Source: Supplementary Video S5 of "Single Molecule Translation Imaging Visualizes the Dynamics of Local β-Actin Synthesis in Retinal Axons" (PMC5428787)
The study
The authors develop single molecule translation imaging (SMTI) in cultured Xenopus laevis retinal ganglion cell axons. The cells express Venus fused to β-actin, with β-actin untranslated regions. Existing Venus is bleached; each newly made Venus should then flash briefly before bleaching, so one flash is read as one translation event.

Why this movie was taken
It is the Netrin-1 example; other movies show culture medium and Netrin-1 after puromycin. Left: Venus fluorescence (green) taken before recording, a still reference. Middle: raw SMTI signal (greyscale) with the growth cone outline from that image. Right: localized flashes (magenta), plotted cumulatively. Bottom: histogram of detected flashes against time. Epifluorescence, 200 ms exposures; printed clock 00:00 to 02:09 (min:s). The protocol is 60 s of baseline, then a drop of Netrin-1 (600 ng/ml) during imaging; the moment of addition is not marked in the frames. The length of the scale bar is not stated.

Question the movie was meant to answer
When and where do Venus-β-actin flashes appear in a growth cone given Netrin-1, and does their rate change over time?

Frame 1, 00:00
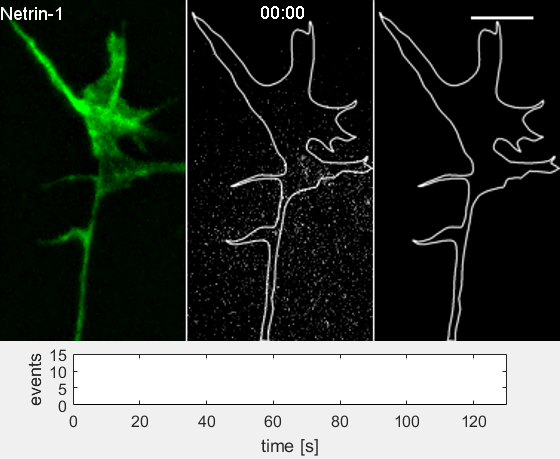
A retinal ganglion cell axon ends here in a growth cone, the motile tip that steers it toward its targets. The Venus-β-actin reference, taken before recording, shows a thin shaft with short side protrusions widening into an actin-rich palm with several finger-like extensions; the brightest protein lies along the palm and its long leading process, where actin is probably bundled or simply thicker.

The growth cone is far from the soma, so it makes some of its own protein. In other work on these axons, β-actin mRNA is carried there through its 3′ untranslated region, and Netrin-1, acting through its receptor DCC, raises its local translation within minutes, supplying actin for turning. Here the reporter carries β-actin untranslated regions, so a flash marks a newly made protein whose Venus has just folded and matured, slightly later than synthesis itself.

At time zero the growth cone is in its unstimulated baseline, with most old Venus apparently bleached: the bright palm no longer stands out, and no events have been counted. The speckle cannot be read as translation, because it is just as dense outside the axon; a faint cluster at the growth cone's base could be residual Venus. The next minute should give the resting synthesis rate.

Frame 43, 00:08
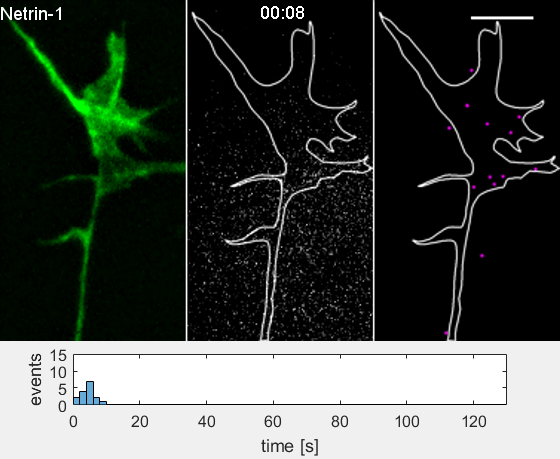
The growth cone is already making β-actin before Netrin-1 is due, so these first flashes probably represent resting synthesis. At the growth cone's base and inside the palm, compact flashes far brighter than the speckle are gone within about 0.4 s, as expected if a freshly matured Venus is quickly bleached. One just beyond the palm's margin behaves differently: it shines near 3 s, fades, and returns near 5 s, so one Venus blinks or two share the place. Venus maturation takes minutes in other cells (half-time about 20 min for mVenus in yeast, PMC8938947), so these proteins were likely begun before recording started.

Most localizations lie in the growth cone, scattered over the palm and edges with four close together at its base; the shaft contributes almost none. In other work on these axons, β-actin mRNA gathers in the central growth cone (PMC6139529), which could explain the base cluster. At least three of its four sites match compact flashes, so diffuse residual Venus alone does not explain it. One localization lies clearly outside the axon and two, both bright, just beyond the outline.

Counts per two-second bin run 2, 4, 7, 2, then 1 in a bin still filling. With so few events, that peak could be chance, bursty translation or leftover Venus bleaching, and cannot be a Netrin-1 response if the protocol was followed.

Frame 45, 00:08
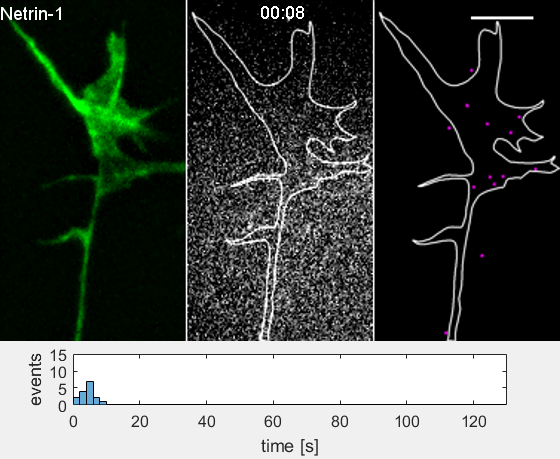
The growth cone yields no new detected β-actin synthesis in this fraction of a second: the localizations are the same and the latest bin still holds one count. At a resting rate of only a few events per bin, a gap this short is expected and does not mean translation has paused.

The raw signal brightens suddenly on both sides of the axon's outline, so it is a background change, not a burst of new Venus. The culture-medium example surges at the same clock time and the puromycin-treated one about a second later, so the cause is probably procedural: a change in illumination or display scaling, or stray light or fluorescence from a drop added earlier than the nominal 60 s. It is also far too quick for Netrin-1 to act through DCC, translation and Venus maturation. While it lasts, dim flashes could be missed.

The bins add up to about 16 events, yet only about 13 separate localizations are visible. Some may overlap, which could mean repeated synthesis at one site, or one Venus blinking and being counted twice; these frames cannot separate the two.

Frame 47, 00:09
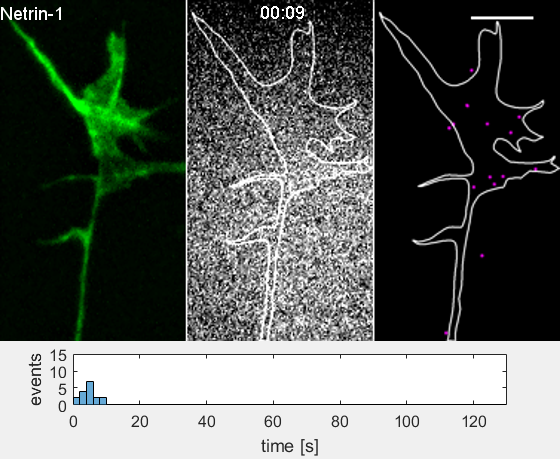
The growth cone adds one detected β-actin synthesis event, at the palm's margin beside the base of the long leading process: one new localization appears there and the latest bin rises from 1 to 2. This is still resting synthesis, since Netrin-1 is not due for about another 50 seconds.

The new event lies almost beside an earlier one. Two proteins may have come from a single mRNA with several ribosomes, or from neighbouring mRNAs held at the edge, where new actin could feed nearby filaments. One Venus blinking and being counted again is equally possible, and a single pair could be chance. The earlier spot lies just outside the outline, which was fixed before recording, so the margin may have shifted slightly or the localization may be imprecise.

The raw background is brighter both inside and outside the axon, so it does not report more Venus, but it could hide weak flashes and make the resting rate look lower.

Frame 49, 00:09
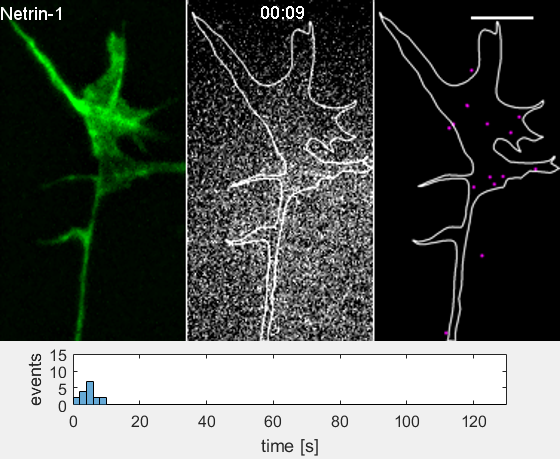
The growth cone adds no detected β-actin synthesis in this fraction of a second: the localizations are unchanged and the newest bin stays at 2. At resting synthesis of a few events per two seconds, a gap this short is expected, so it says nothing about translation slowing.

The raw background dims again on both sides of the axon's outline, and no spot inside the growth cone stands out as a fresh Venus flash. Such a quick, shared rise and fall supports the earlier reading that the brightening came from illumination or display scaling. A real burst of synthesis would have left discrete flashes within the axon and raised the count. Dim flashes may now be easier to detect, so any change in event rate around these seconds should be read cautiously. Netrin-1 is still not due under the protocol, so this remains baseline.

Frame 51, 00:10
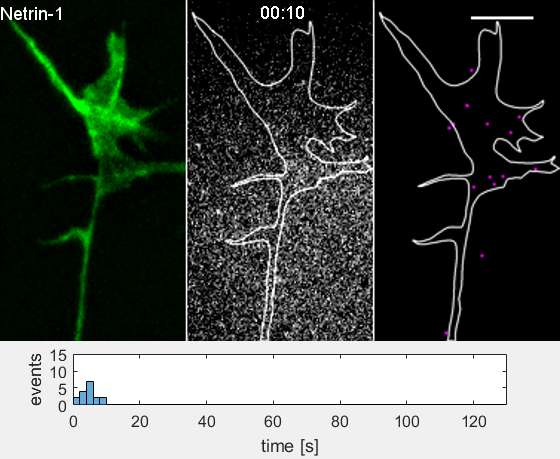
The growth cone adds no detected β-actin synthesis before the fifth two-second bin ends: the localizations are unchanged and that bin closes at 2, for about 17 events in ten seconds.

The last two complete bins hold 2 each, after the earlier 7. The early peak therefore has not persisted, as expected from a chance cluster, a brief burst of translation or the last old Venus bleaching. If leftover Venus contributed, the first seconds overstate resting synthesis, and the later bins may be the better guide, but numbers this small cannot settle it.

The growth cone's base still looks faintly brighter than its surroundings, without a discrete flash. This diffuse signal fits residual Venus-β-actin or autofluorescence in thicker cytoplasm better than a single new protein. It does not account for the localizations already mapped there, most of which came from compact, brief flashes. The background has dimmed by about a third both inside and outside the axon, which does not indicate a loss of Venus.

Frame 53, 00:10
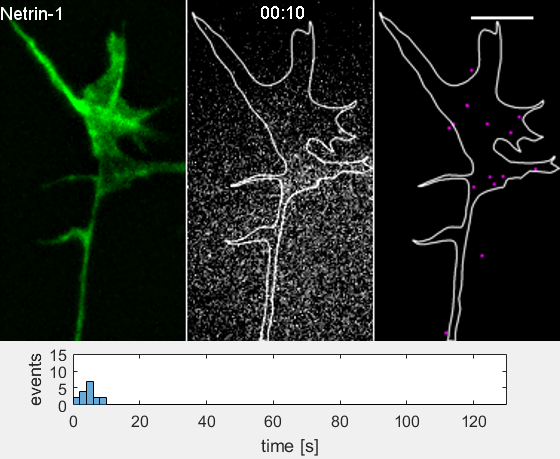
The growth cone shows no newly detected β-actin synthesis over this fraction of a second. The localizations are unchanged, and no count has appeared beyond the bin that closed at 2. At the resting rate seen so far, a gap this short is expected and does not indicate a pause in translation.

The background dims again both inside and outside the axon, but the growth cone's base keeps its diffuse glow and now stands out slightly better within the outline. That supports a source in the axon itself, probably unbleached Venus-β-actin or autofluorescence where the cytoplasm is thick, and not one fresh Venus, which should appear as a compact, brief spot. Older Venus-β-actin could also diffuse in from the less bleached shaft, but these frames show no such movement. Compact flashes earlier marked most of the clustered localizations there, so the glow and the events are probably separate signals, although some old Venus bleaching could be among those flashes.

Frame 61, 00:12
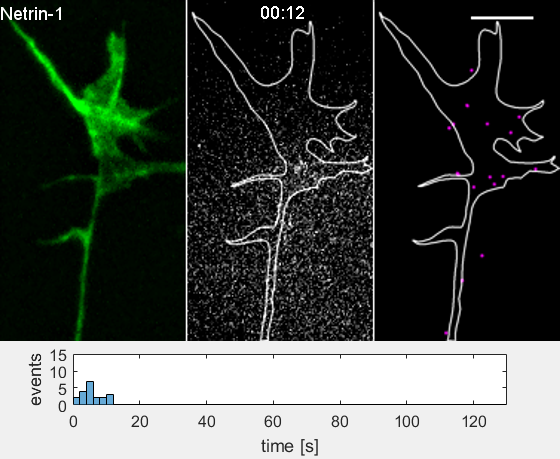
The axon continues resting β-actin synthesis at a low rate, now also behind the growth cone: the 10–12 s bin reaches 3, close to the 2 in each of the two bins before. This supports a baseline of about one event per second once the early peak is set aside.

One new site lies at the root of the side protrusion just below the palm, where a bright raw spot sits near 11.6 s, and another at the edge of the shaft farther back. Local synthesis there could supply actin to side protrusions, but neither shows growth, as the outline is fixed. The shaft now contributes more than the "almost none" noted earlier, though a single edge event could be a false detection. Three counts but only two clear new sites suggest overlap with an existing site.

A compact patch now appears at the growth cone's base, where only diffuse glow lay 0.4 s earlier. Such a sudden onset fits a fresh Venus-β-actin flash that has not yet been counted better than residual Venus, which should fade and not appear; a particle drifting into focus is also possible.

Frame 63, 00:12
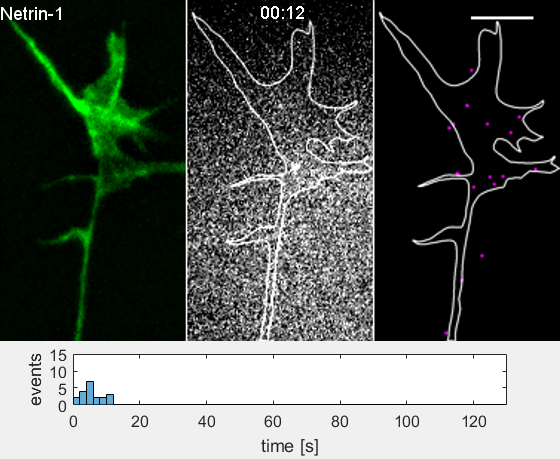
The growth cone adds no detected β-actin synthesis in this fraction of a second: the localizations are unchanged and the 10–12 s bin stays at 3. At the resting rate, that is an expected gap.

The compact patch at the growth cone's base persists in the same place and still receives no localization. That does not weigh against a fresh flash, because other flashes have been added to the map only when or after they fade. It looks stronger now, but the background has jumped again inside and outside the axon, so this need not mean more Venus. The reference shows only moderate Venus-β-actin there, well below the palm and leading process, so evenly left-over Venus should not stand out at this spot. A newly matured Venus-β-actin, or a few close together since the patch is broad, is the simplest reading. A slow-bleaching Venus clump or an autofluorescent organelle drifting into focus remains possible.

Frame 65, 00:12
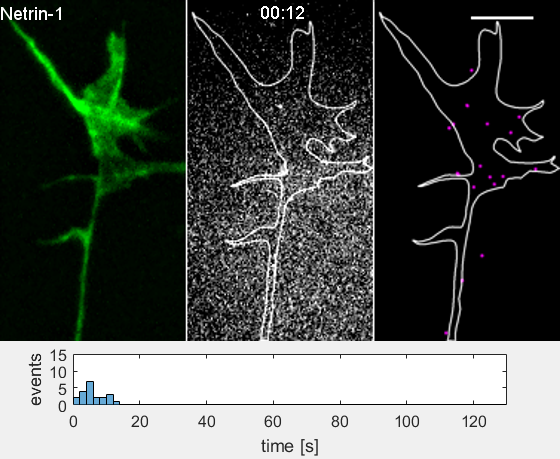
The compact patch at the growth cone's base now goes dark and is counted: a new localization falls almost exactly where it was, and the 12–14 s bin opens at 1. Having lasted only about 0.8 s, it fits newly matured Venus-β-actin bleaching, and the background dimming shared inside and outside the axon cannot alone explain the loss. The patch was broad for one molecule, so a few proteins close together remain possible. Another bright spot now sits a short distance away, in the notch between the palm and its side protrusion. It could be a separate flash or the same particle having moved, so bleaching in place is not proven.

In the palm, a small bright spot lies almost on an earlier localization, without a separate new count. If it is a real flash, the same place may have made β-actin again, as repeated translation of one mRNA would allow; a blinking Venus could look the same. Overall, resting synthesis continues at its low rate, well before Netrin-1 is due.

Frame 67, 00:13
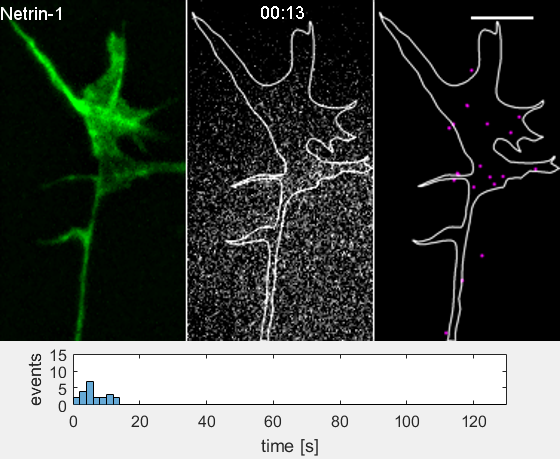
The growth cone adds one detected β-actin synthesis event, at the root of the side protrusion just below the palm, and the 12-14 s bin rises from 1 to 2. The pace still matches the resting rate of about one event per second, with Netrin-1 not due for another three-quarters of a minute.

The new site lies on the protrusion's lower edge, close to the earlier localizations there. Such a cluster could mean that β-actin mRNA is held at the protrusion's base, where new actin could feed its filaments. A few events could also cluster by chance, and any flash this close to the drawn outline is hard to verify in the raw signal.

The bright spot in the palm has vanished, as a short Venus flash would, but the single added count is accounted for at the protrusion. Repeated synthesis at that palm site is therefore not supported by the count, and blinking or noise remains possible, especially as the background has dimmed too.

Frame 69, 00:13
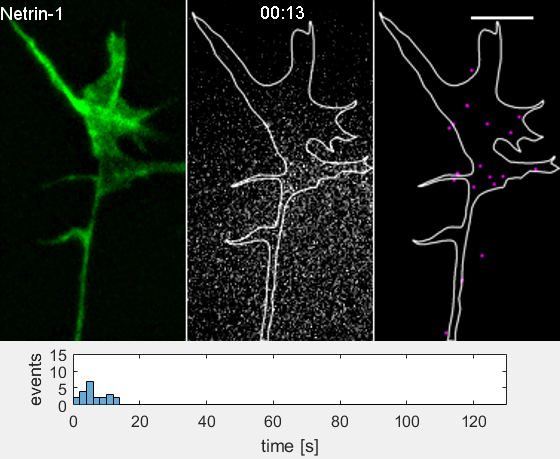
The growth cone adds no detected β-actin synthesis in this fraction of a second: the localizations are unchanged and the 12-14 s bin stays at 2. At about one event per second, such a gap is expected and does not suggest that resting translation has slowed. Netrin-1 is not yet due under the protocol.

The compact patch counted earlier at the growth cone's base has not returned. Its continued absence favours irreversible Venus bleaching over a blinking molecule or a stable autofluorescent organelle, although a particle that left focus would look the same. What remains at the base is a faint, diffuse excess over the surroundings, slightly easier to see as the shared background dims. This is probably residual Venus-β-actin or autofluorescence in thicker cytoplasm, since one new protein should give a compact flash. No such flash stands out in the axon here.

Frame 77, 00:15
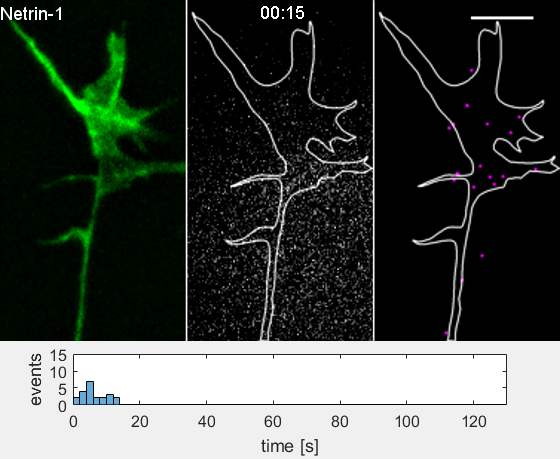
The growth cone has now gone about two seconds without detected β-actin synthesis, a gap much like the one between about 9 and 11.6 s. The localizations are unchanged, the 12–14 s bin closes at 2, and no count has appeared after it. At about one event per second, random timing would leave a gap this long roughly one time in seven, so resting translation need not have slowed.

The background dims inside and outside the axon, which should not hide fresh flashes unless display scaling also lowers them. The faint excess at the growth cone's base fades along with it, so this is no evidence that Venus-β-actin is being lost there.

Of about 18 separate sites so far, only three lie off the axon, one of them clearly away and two just beyond the outline, although the surroundings cover about four times the axon's area. If detection was equally sensitive there, most events inside the growth cone are probably not random noise, though residual Venus could still contribute.

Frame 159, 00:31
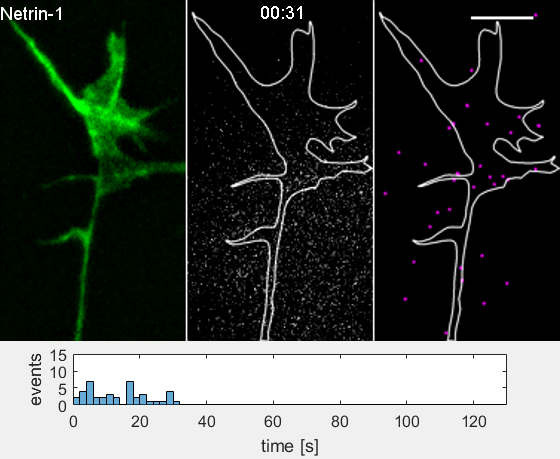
The axon's resting β-actin synthesis looks slower than the counts suggested. Of 15 new localizations, only three fall in or on it: along the leading process, in the shaft, and at the lower edge of the growth cone's base, where a bright raw flash near 18 s matches. The palm's margin also lights up again from about 16 to 18 s and adds a mark beside the site of the first seconds. This could be renewed synthesis there, but two seconds is long beside most flashes, so a slow-bleaching Venus is also likely. Another site, also seen as a brief spot near 28 s, lies just beyond the outline between two finger-like extensions, where a thin filopodium may have moved.

The other 11 lie off the axon, so they are probably false detections or fluorescent debris. Per unit area, new sites are no denser on the axon than around it, unlike in the first 14 s. The jump to 7 at 16–18 s is mostly off-axon and comes while the raised background is still settling, so it is no clear translation burst. Bins then fall to 1, with a brief 4 at 28–30 s.

So few axonal events after the early peak would fit residual Venus having inflated the early rate. Twenty new counts exceed the visible sites, so overlapping events may be hidden. Netrin-1 is still not due.

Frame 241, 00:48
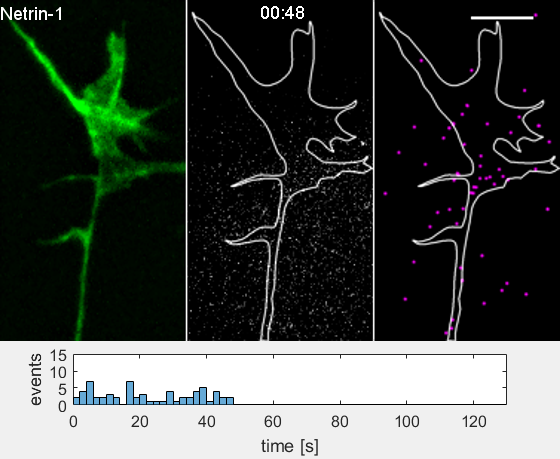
The growth cone picks up its resting β-actin output again, mostly at its base: of about 19 new visible sites, roughly 12 fall in or on the axon. Seven are near the base and its junction with the shaft, where a compact raw patch near 34 s matches new localizations. β-actin mRNA and ribosomes are probably concentrated there, though thicker cytoplasm and residual Venus remain alternatives. Two more lie in the shaft, and a bright flash near 45 s marks the root of the rear side protrusion, where new actin could supply branch filaments.

Bins rise to 5 at 38–40 s, then settle to 2, averaging about 1.3 counts per second. The slowing in my last note was therefore not sustained, and a steady loss of residual Venus cannot explain the whole baseline. One vivid flash near 42 s lies well off the axon, so brightness alone does not prove translation. Under the protocol, this rise precedes Netrin-1 and shows how far baseline fluctuates.

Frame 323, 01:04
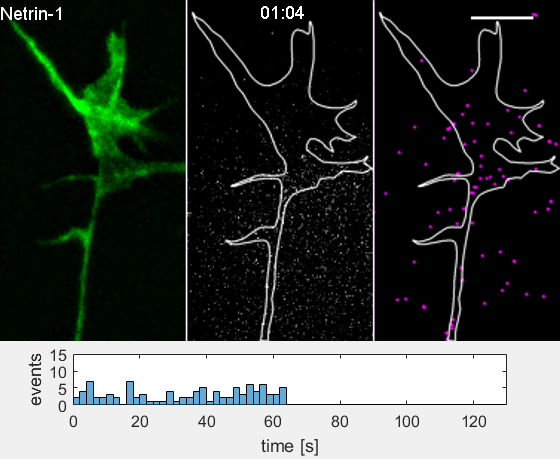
The growth cone enters its Netrin-1 period without any rise in its own β-actin synthesis. Total counts do climb, to 3–6 per bin from 48 s, or about 2.2 per second, but this starts before the nominal addition at 60 s, and the last two bins, 3 and 5, go no higher. Four seconds is also probably too short for DCC signalling, translation and Venus maturation to yield new flashes.

Only about six of some 16 new visible sites lie in or on the axon, half the number in the interval before: inside the palm, at a finger's root and along the shaft, with vivid flashes in the shaft near 57 s and at the finger's root near 58 s. Just outside the palm's margin, flashes near 57 and 59 s recur where early ones clustered, so repeated synthesis at a shifted edge or a blinking Venus is possible.

The rise comes instead from the surroundings. A bright particle beyond the growth cone's fingers recurs, one vivid object near 53 s well off the shaft is counted more than once, and another at the field's edge flashes repeatedly from about 53 s. About a dozen of the 35 new counts leave no visible new site, and several coincide with that edge object. Total counts are therefore a poor measure of axonal translation here.

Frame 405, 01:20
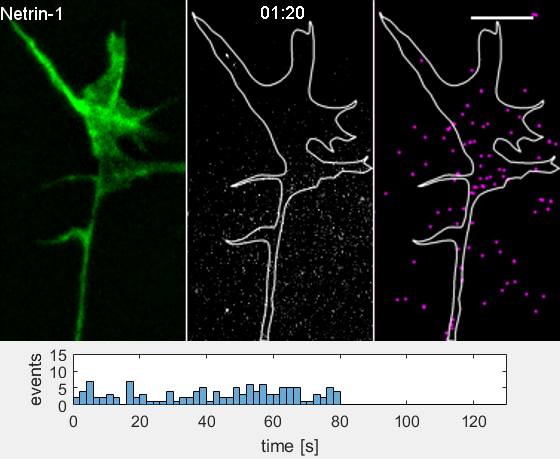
The growth cone keeps making β-actin at about its resting pace through the first 20 s after nominal Netrin-1 addition. Counts hold at 5 per bin to 68 s, fall to 1 in two bins, then recover to 5 and 4. They average about 1.6 per second, below the previous interval. About seven of 17 new sites lie in or on the axon, six spread from the palm to its base and one in the shaft, and four more marks repeat on such sites. That is more axonal marks than between 48 and 64 s but about the same as between 32 and 48 s, so no response to Netrin-1 can be claimed.

Some sites are counted repeatedly. One at the base is marked three times between 66 and 68 s around a single vivid flash. Another, at the root of a forward extension, flashes near 66.5 s and again from 74 s for almost three seconds. One mRNA yielding several proteins could do this, but so could a blinking or slow-bleaching Venus, and the long flash favours the latter.

Bright spots now in the leading process are not yet clearly counted; another lies off the shaft, so neither proves translation. DCC signalling could speed ribosomes already on mRNA, but Venus maturation would probably still delay their flashes.

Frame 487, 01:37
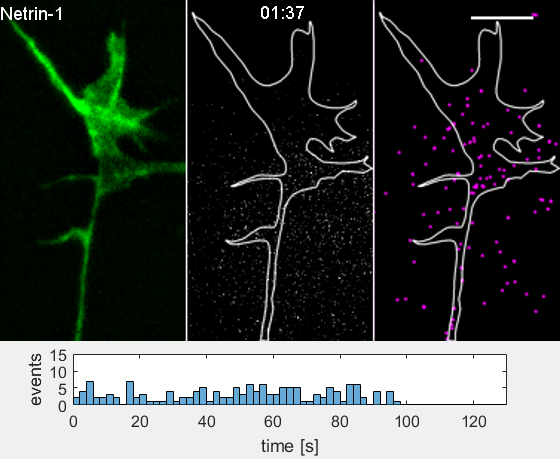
The growth cone contributes only part of a brief cluster of counts, with no sustained rise 37 s after the nominal Netrin-1 addition. Two successive bins reach 6 at 82–86 s, the densest four seconds so far, but of 11 marks that can be placed only about four fall in or on the axon, in the palm, at its base and at the root of the leading process. Counts then fall, with empty bins at 88–90 and 92–94 s between isolated bins of 4. The average, about 1.4 per second, remains within the baseline range, so chance and off-axon objects fit better than a switch in rate. A Netrin-1 effect may still be waiting on Venus maturation.

About seven of 16 new sites lie in or on the axon: four in the palm and the root of the leading process, one at the root of the sideways extension, marked by a vivid flash near 95 s, and two in the shaft, one beside the rear side protrusion, with flashes near 95.5 and 97 s. Such synthesis could feed those extensions, though no growth can be seen.

A vivid flash near 86 s matches a counted site beside the palm, outside the axon. Conversely, the leading-process spots at 80 s and one in the forward finger near 92 s leave no new localization, so the count can include off-axon objects and perhaps miss real proteins.

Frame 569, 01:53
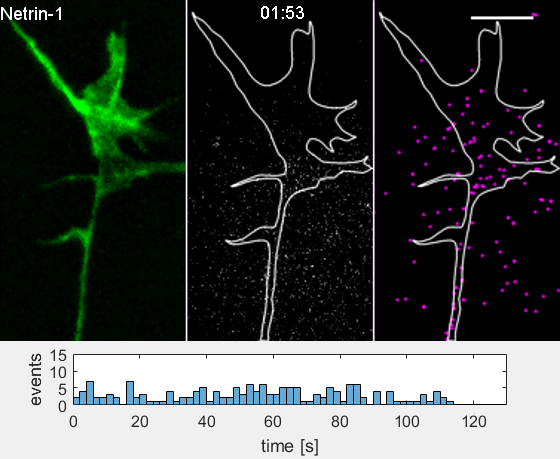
The growth cone makes β-actin more slowly now, still without a sustained response 53 s after nominal Netrin-1 addition. Bins stay at 1 from 96 to 104 s, then reach 3 and 4 before falling again: about 14 new counts, or 0.9 per second, against 1.4 before. This remains within baseline variation, and the brief 4 at 108–110 s resembles earlier swings, so the 82–86 s cluster did not begin a lasting increase.

About four of ten new sites lie in or on the axon, three in the shaft and one in the sideways extension. At 108 s two axonal flashes come almost together: one in the extension, nearly on a site mapped in the first seconds, and one in the shaft, close to but separate from a site mapped near 102 s. Near 111.5 s the palm flashes again on a site first mapped near 84 s. These returns could reflect held mRNAs translated again, or chance in crowded regions. Off-axon flashes near 102 and 105 s are also counted, and an object just beside the shaft is marked more than once from 111 s, so the total overstates the axon.

Netrin-1 may have little effect in this cell, or newly started proteins may still await Venus maturation; the movie cannot separate these.

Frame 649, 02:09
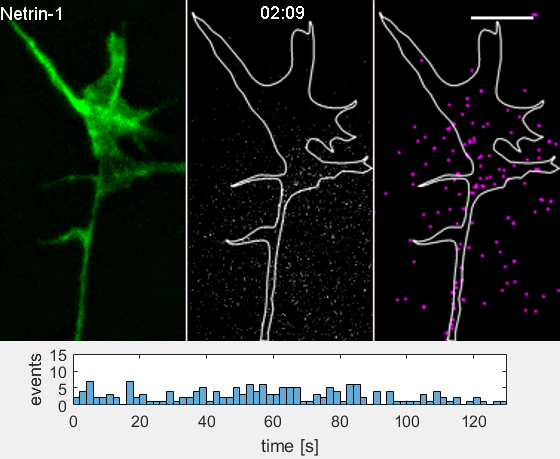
The growth cone ends the movie with its lowest β-actin output so far: about 8 new counts in 16 s, or 0.5 per second, with no bin above 2. Only about four marks fall in or on the axon. The clearest come near 120 s, when vivid flashes at the palm's margin and then inside the palm are both counted; the second falls in a part of the palm marked several times since 64 s, as a held mRNA or a blinking Venus could produce. Two weaker sites lie in the shaft. A vivid flash elsewhere in the palm near 124 s is a good candidate for a new Venus-β-actin, but leaves no localization there, so the map may miss real proteins.

Counts average about 1.5 per second before nominal Netrin-1 addition and 1.1 after; marks in or on the axon alone fall from about 0.6 to 0.4 per second. A lasting increase is therefore not supported. The 76–86 s cluster could be a brief response that faded, but the axon was at least as active between 34 and 44 s.

The late decline could reflect less translation, fewer previously made proteins left to mature, light damage or focus drift. Venus maturation may also put Netrin-1-driven flashes beyond the recording, and off-axon detections further obscure the growth cone's own rate.

